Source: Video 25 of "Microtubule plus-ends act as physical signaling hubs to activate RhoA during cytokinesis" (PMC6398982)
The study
The authors film dividing Drosophila S2 cells, flattened on concanavalin A-coated glass, by live TIRF microscopy, which shows only the region next to the coverslip. They ask where cytokinesis regulators are located during division and how this relates to microtubules. RacGAP50C is one of the two components of the centralspindlin complex.

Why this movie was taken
It tests a RacGAP50C mutant in which four amino acids (PTIV, 533-536) are deleted from a sequence the authors suspected of interacting with EB1, a microtubule plus-end protein. The mutant, tagged with EGFP, was expressed by transient transfection; removal of the endogenous protein is not mentioned. Panels: top left, microtubules (Tag-RFP-T-α-tubulin); top right, mutant RacGAP50C-EGFP (labelled "PTIV-RacGAP50C"); bottom left, merge (tubulin red, RacGAP50C green); bottom right, clock (mins:secs), 00:00 to 06:53. Frames are 5 s apart after anaphase onset; whether 00:00 is anaphase onset is not stated. Scale bar 5 µm.

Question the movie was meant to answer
Where is the mutant RacGAP50C located over time as the cell divides, and how does its distribution relate to the microtubules?

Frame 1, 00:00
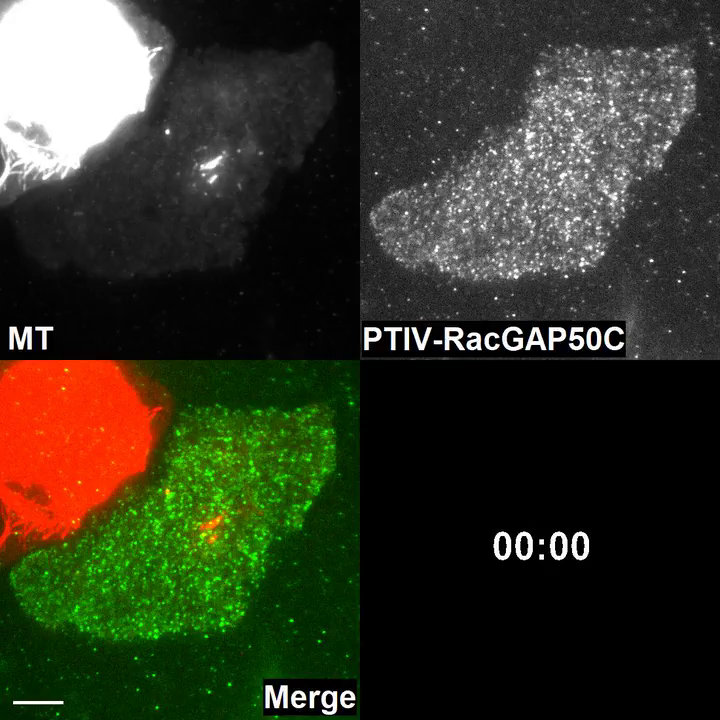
This dividing S2 cell must build its cleavage furrow midway between its two chromosome sets once they separate, and centralspindlin helps place it. RacGAP50C pairs with the kinesin-6 Pavarotti. From other work, the complex bundles microtubules and moves toward their plus ends [PMC4838857], gathers at the midzone and equatorial cortex, and binds the RhoGEF Pebble, which activates Rho1 [PMC10238489] to drive actomyosin contraction. Growing plus ends also carry EB1, so RacGAP50C might reach or stay on those tips through EB1. Deleting PTIV tests whether this sequence is needed for that, although endogenous RacGAP50C may still be present and could pair with the mutant.

At 00:00 the mutant has not been concentrated at any division site. Its puncta cover the whole basal cortex with no equatorial band, and I see no tip-like clusters or clear enrichment on microtubules. Few microtubules reach this cortex: a few short, bright segments and scattered specks lie near the cell's middle, probably the lowest spindle fibres or microtubule ends dipping into the TIRF layer, with most of the spindle out of reach above. The cell has no recognisable furrow and spans about 18 µm across its middle; its concave side follows the neighbour, which has far more tubulin signal but no evident mutant. This fits a cell before or close to anaphase onset, ahead of cortical patterning, but chromosomes are unlabelled, so the stage is inferred.

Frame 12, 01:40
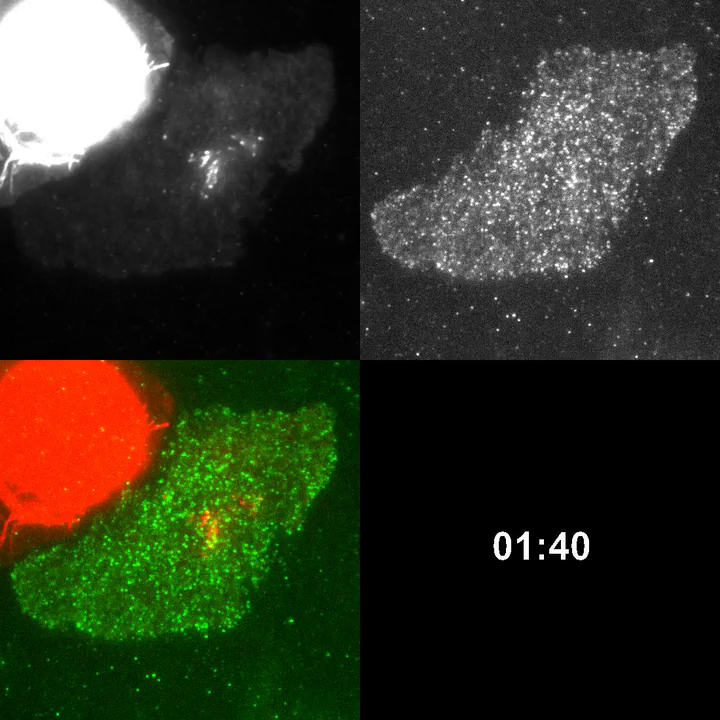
The spindle keeps probing the basal cortex with a few microtubules, while the mutant RacGAP50C still covers that cortex with no equatorial band. The bright segments near the cell's middle rearrange from one frame to the next, about 25 s apart, and a smaller group of dots beside them, present since about 00:24, comes and goes. The amount of microtubule in the layer rises only slightly and not steadily, which fits ends growing into and shrinking out of the thin TIRF layer, though spindle movement could contribute. The 25 s spacing itself suggests anaphase has not started, because 5 s frames follow its onset.

Some mutant puncta overlap the central cluster, and the central cortex is now relatively brighter than the cell's ends. That contrast arises mainly because the ends dim by roughly a tenth while the centre holds its signal, so bleaching with slight central retention could explain it; puncta this dense would also overlap microtubules by chance. I see no distinct tip clusters. Loss of EB1 binding could explain that, but so could a stage too early for centralspindlin to load onto microtubules. The cell's edges have not drawn inward.

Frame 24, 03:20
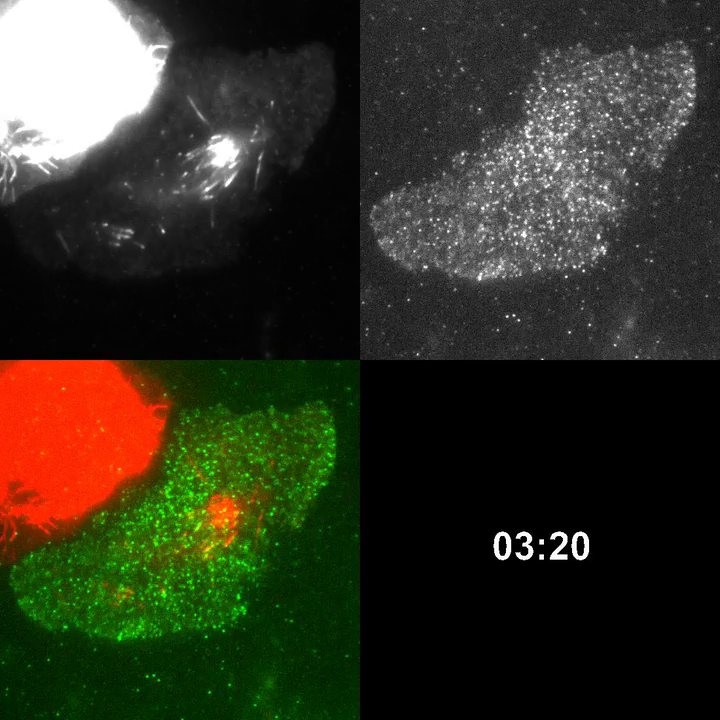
The cell is probably entering anaphase: both halves of the spindle begin sending microtubules to the basal cortex, nearly tripling the amount there since 01:40. The original cluster has become a dense core with fibres fanning toward the opposite half. A second, smaller group, no more than a speck at 02:30, is clear there by 02:55 and gains members. Isolated microtubules also reach the cortex nearer the edges. Growth of astral and outer spindle microtubules would explain this, perhaps helped by the spindle elongating or settling lower. The first cluster then belongs to one half-spindle, and the equator lies between the two groups.

The mutant RacGAP50C becomes modestly denser across the cell's central region from about 02:30, mostly beside the bright core rather than on it, with some overlap along the fibres facing the other half. That hints at equatorial recruitment without PTIV, possibly through endogenous partners, although the polar ends also keep dimming, so part of the contrast may be bleaching. Isolated microtubules show no clear tip clusters, and puncta still cover both ends. I see no furrow ingression.

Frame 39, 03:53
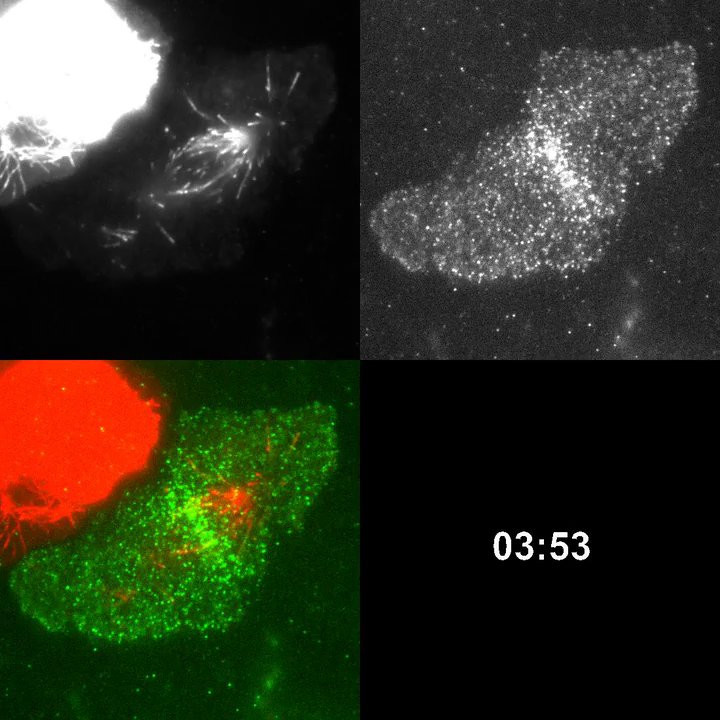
The mutant RacGAP50C is now gathering into an equatorial band, strengthening the hint at 03:20: it can mark the division plane without PTIV. The diffuse central enrichment sharpens by about 03:38, then becomes a dense stripe across the spindle axis between the two microtubule groups, closer to the brighter one, although these groups need not mark the poles. Signal at the equator rises by roughly half within 33 s, whereas puncta at both ends barely change, so most of the new protein probably comes from the cytoplasm or from cortex close to the stripe.

Meanwhile, fibres from the bright core lengthen toward the opposite half, probably plus ends first, and several cross the stripe. Mutant signal overlaps them there but does not obviously follow them to their far ends, and part of the stripe lies where few microtubules are visible. Isolated microtubules near the pole also lack clear tip clusters. This fits equatorial accumulation without evident tip tracking; Pavarotti-driven transport or endogenous partners could contribute. The equatorial edges have not drawn inward, so the band precedes visible ingression.

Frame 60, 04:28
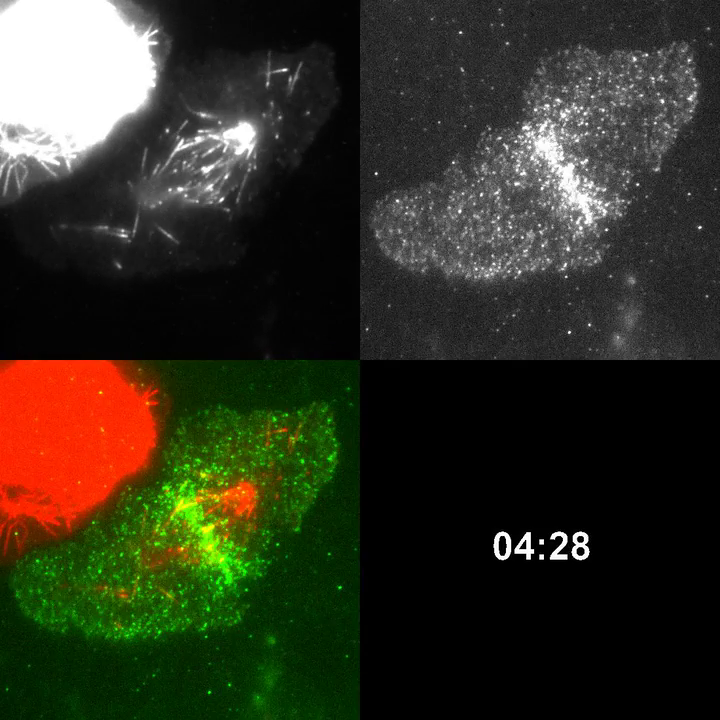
The cell is consolidating its division plane: mutant RacGAP50C condenses from a loose belt of puncta into a brighter, nearly continuous band, most clearly from about 04:13. Puncta at the cell's ends dim by about a tenth while the mutant's total basal signal stays level, so polar pools may be feeding the band, although bleaching could contribute.

Beneath it, more spindle fibres reach the TIRF layer, running from the bright core toward a fainter focus in the other half. If these two foci mark the poles, they lie about 11 µm apart and the band sits midway between them. Mutant signal now overlaps several fibres in bright patches where they cross the equator, but fades along their outer stretches. This fits centralspindlin gathering at antiparallel overlaps or on stabilised equatorial microtubules, probably with Pavarotti and perhaps endogenous RacGAP50C.

Long microtubules growing across the polar cortex still carry no clear mutant tip clusters: their ends hold no more mutant than random spots nearby. Equatorial recruitment therefore persists without evident tip tracking. Neither equatorial edge has ingressed.

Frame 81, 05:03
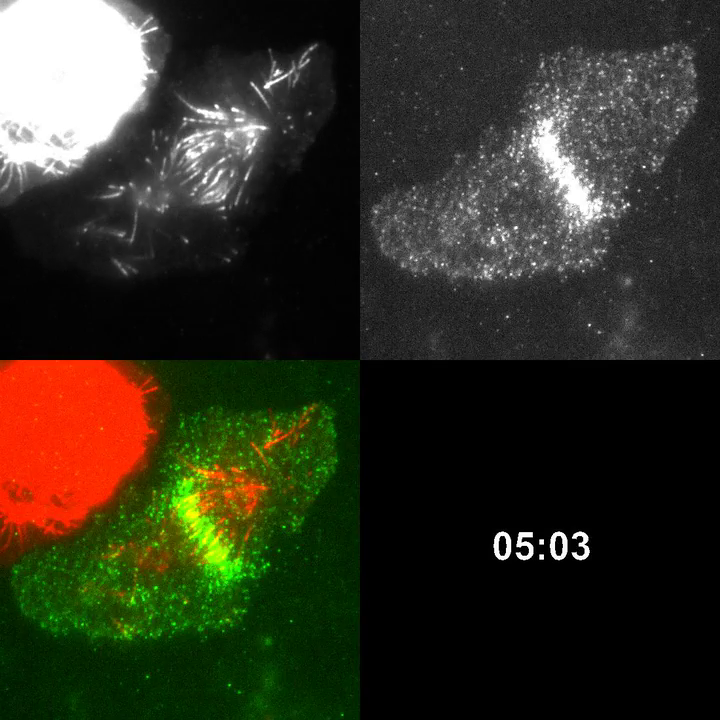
The spindle is elongating while the cell builds a compact, microtubule-associated division band from mutant RacGAP50C. The foci of the two half-spindles move from about 11 to about 14 µm apart, chiefly because the brighter one shifts toward its end of the cell, as expected for anaphase B; other S2 spindles lengthen by about 5 µm [PMC3080273]. The band brightens, with gains increasingly hidden by display saturation, while puncta beside it change little. By 05:03 its edge is comb-like, with short streaks parallel to the spindle fibres. This strengthens the idea that the mutant accumulates along equatorial microtubule segments, probably with Pavarotti and perhaps endogenous RacGAP50C.

Meanwhile, the bright core shrinks to a narrow focus as its fibres spread into a fan whose far ends largely reach the band; microtubule reorganisation or the pole lifting out of the TIRF layer could explain this. The fainter focus now radiates short microtubules in several directions, supporting its identity as the opposite aster.

Astral microtubules multiply near both ends of the cell without clear mutant tip clusters, so equatorial enrichment still proceeds without evident tip tracking. Neither equatorial edge has ingressed.

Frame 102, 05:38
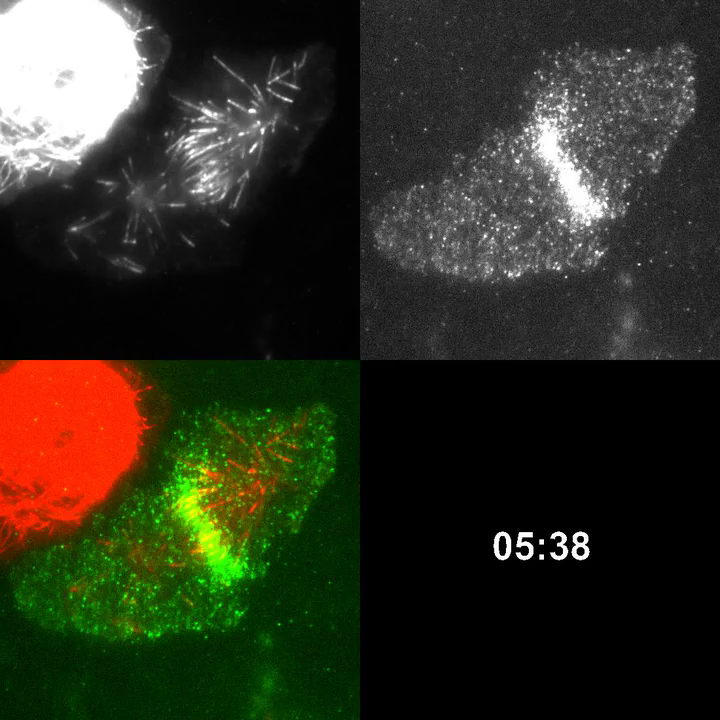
The cell holds its division plane while the microtubules meeting it thicken. The bright half-spindle's equatorial ends bundle up within the band, where tubulin signal rises by roughly a third or more from about 05:13. The mutant RacGAP50C band stays in the same place and remains dense, with little further brightening or narrowing, so the fast recruitment phase seems to have slowed, although saturated display could hide more gain. Its comb-like texture still follows the fibres, and the strongest overlap lies at those equatorial ends. That supports retention on equatorial microtubule segments without PTIV, with endogenous RacGAP50C still a possible helper.

The narrow polar focus seen at 05:03 opens from about 05:23 into an aster-like array, with microtubules pointing toward the cell's end as well as the equator. The opposite aster also becomes more star-shaped, and the two foci drift about 1 µm further apart. Renewed astral growth typical of late anaphase probably contributes, along with the poles shifting within the TIRF layer.

These astral microtubules turn over within seconds and still show no clear mutant tip clusters. The equatorial edges have not ingressed.

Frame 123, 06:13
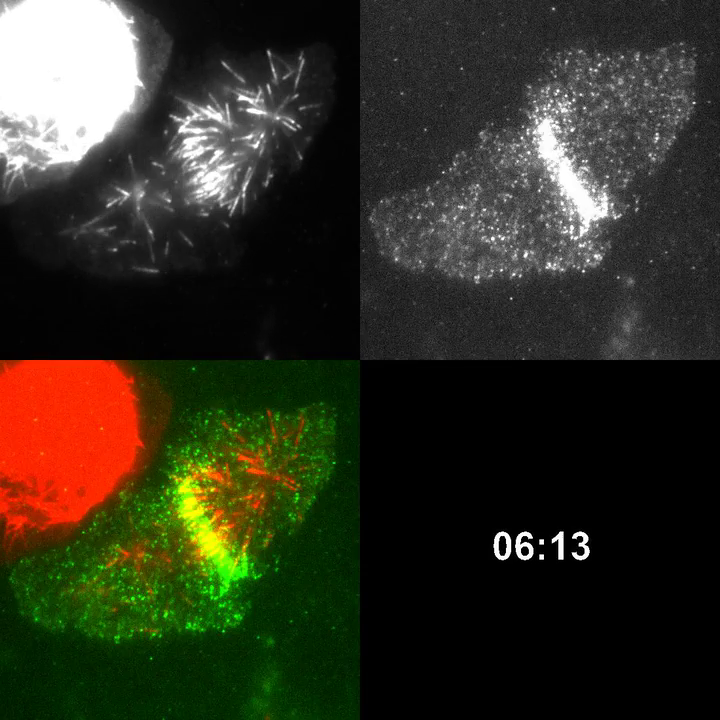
The half-spindle with the denser fibres is separating into two microtubule populations: a set of thick, bright fibres ending at the equator, and a distinct aster at the pole with microtubules radiating all around. The equatorial fibres look less continuous with the pole, which has moved further toward its end of the cell; the two asters are now about 15 µm apart. This fits late-anaphase bundling and stabilisation of midzone or subcortical microtubules as the poles separate, though the fibres' inner portions may simply lie above the TIRF layer.

Mutant RacGAP50C stays locked to the same plane, overlapping these fibres at their equatorial ends but not along their polar stretches. Stable equatorial retention without PTIV therefore continues, possibly helped by endogenous RacGAP50C.

In the other half, dynamic astral microtubules reach the periphery; some run along the cell edge, and one bends there around 05:53-05:58. From about 05:43 to 06:08, mutant puncta line up along the end of this edge bundle, most clearly at 05:48-05:53. This is the one place where the mutant seems briefly to favour an astral microtubule end, although puncta are also common along the edge. Other astral ends lack clear clusters. The cell's width at the equator is unchanged, so there is no furrow ingression.

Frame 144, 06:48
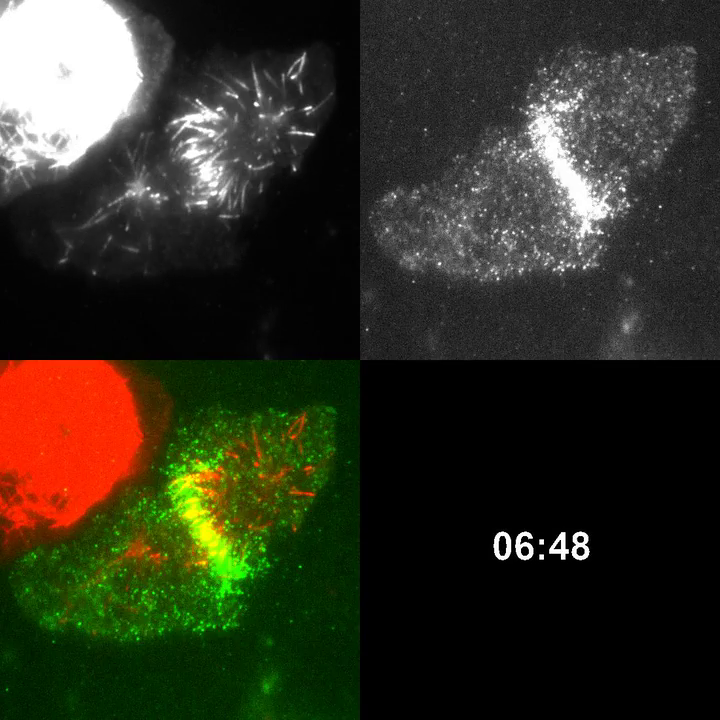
The cell keeps its division plane while the brighter half-spindle's equatorial fibres lose their inner portions. From about 06:23 the palisade shortens from its polar side and its fibres separate, widening the gap to the aster; by 06:48 tubulin nearest the pole has fallen by over a third, but tubulin within the band has not. Depolymerisation of the polar portions, leaving stabilised equatorial segments, would explain this, as would those portions lifting out of the TIRF layer. The asters stay about 15.5 µm apart, so elongation has paused.

Mutant RacGAP50C stays dense at the equator, and its band extends and gains signal at both ends, most at the end nearest the neighbouring cell, where it rises by about a third. Streaks and puncta there spread along a thick fibre on the bright half-spindle's side. The mutant is probably spreading or being recruited along these microtubules, since the rest of the band shows no loss, although saturation limits that view. Puncta at the cell's ends dim only slightly.

Astral microtubules keep turning over, some curving near the cell's edge, without clear mutant tip clusters. The mutant therefore still supports equatorial enrichment without sustained tip tracking, endogenous RacGAP50C permitting. The equatorial edges show no ingression, so this movie cannot tell whether cytokinesis succeeds.

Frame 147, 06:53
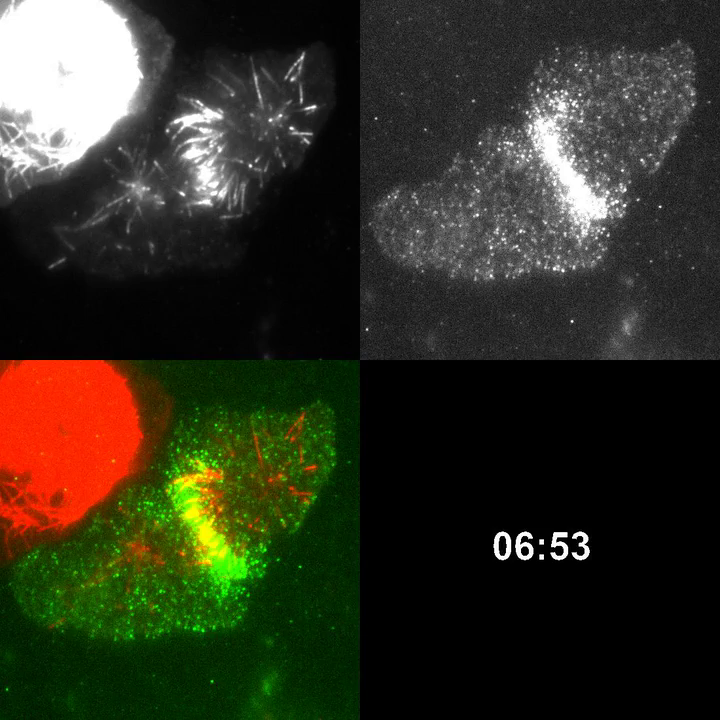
The division plane does not visibly change in these last 5 s. The mutant RacGAP50C band keeps its place, density and overlap with the equatorial fibres, and the extra streaks at the end nearest the neighbouring cell remain. Around it, astral microtubules rearrange even in this single step: several near the periphery change length or position, and the fainter aster shows a slightly different set of spokes. Microtubules holding mutant at the equator are therefore probably more stable than the astral ones, as expected for bundled fibres.

Across the movie, the mutant went from scattered cortical puncta to a lasting equatorial band on microtubule ends, with no sustained clusters on astral tips beyond one brief alignment at the cell edge. In the authors' companion movie of full-length RacGAP50C, by contrast, bright clusters cap polar and equatorial microtubule ends soon after the asters separate. PTIV therefore seems needed for tip loading but dispensable for equatorial enrichment, although endogenous RacGAP50C may assist the latter, and one cell of each kind is thin evidence. Loss of EB1 binding is the likely cause, but binding itself was not measured here. Recording ends without furrow ingression, so the band's ability to drive contraction remains untested.

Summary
A dividing cell places its furrow where centralspindlin gathers between the asters; from other work, RacGAP50C binds Pebble, which activates Rho1 [PMC10238489]. At 00:00 mutant RacGAP50C puncta covered the basal cortex, and few microtubules reached it. From about 02:30 both half-spindles sent microtubules down, one set far denser, and the mutant was modestly enriched between them by 03:20. It formed a stripe by 03:38–03:53, condensed from 04:13, and was a compact band midway between the asters by 05:03. Puncta at the cell's ends dimmed, mostly before the band formed, so bleaching probably contributed. The asters moved from about 11 µm apart (04:28) to about 15 µm (06:13), as in anaphase B. By 06:13 the denser half-spindle had thick equatorial fibres distinct from its polar aster, and their ends overlapped the band. From about 06:23 these fibres shortened on their polar side while the band held and extended near the neighbouring cell. Width at the equator stayed about 18 µm to the end, so whether the band drives contraction is unknown.

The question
The mutant starts all over the basal cortex (00:00), is weakly enriched centrally (03:20), and then holds an equatorial band (05:03–06:53). It overlaps the equatorial ends of spindle fibres, best seen in the 06:13 merge, but not their polar stretches. Astral ends carry little more mutant than random cortex nearby, apart from one brief alignment at the cell edge (05:43–06:08). In the companion movie of full-length RacGAP50C, polar and equatorial tips hold two to three times the local signal within about a minute of the asters separating, and keep it for minutes. That makes the missing tips informative: PTIV is probably needed to load RacGAP50C onto astral tips, but not to enrich it at the equator. In the companion EB1-depleted cell, the partner kinesin-6 behaves alike, forming an equatorial belt without tip clusters, which supports lost EB1 binding. Endogenous RacGAP50C may help form the band. Inside the saturated band, tip binding cannot be told from binding to bundled fibres, and these are single cells with unknown expression levels.

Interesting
First, the end of the band farthest from the neighbour is rich in mutant but has little overlapping tubulin (06:13, 06:53). Centralspindlin may be held there by the membrane, or by microtubules too dim to see. I am fairly sure of the pattern; brief microtubule depolymerisation after band formation, or a membrane-binding mutant, would test this.

Second, the denser half-spindle's fibres end at the band, while the other half sends few visible fibres to it. One-sided microtubules might suffice to hold centralspindlin at the cortex, but the other fibres may lie above the TIRF layer. The EB1-depleted cell shows the same one-sided palisade, so the lopsidedness is not special to this cell. I am unsure of its cause; fast 3D imaging with EB1 would show polarity and missing fibres.

Third, the band gains mutant near the neighbour while the fibres shorten from their polar side (06:23–06:53). Centralspindlin may protect the equatorial segments it coats while uncoated portions depolymerise, or those portions may have left the TIRF layer. My confidence is moderate for the pattern and low for the cause; photobleaching recovery and 3D imaging would test it.

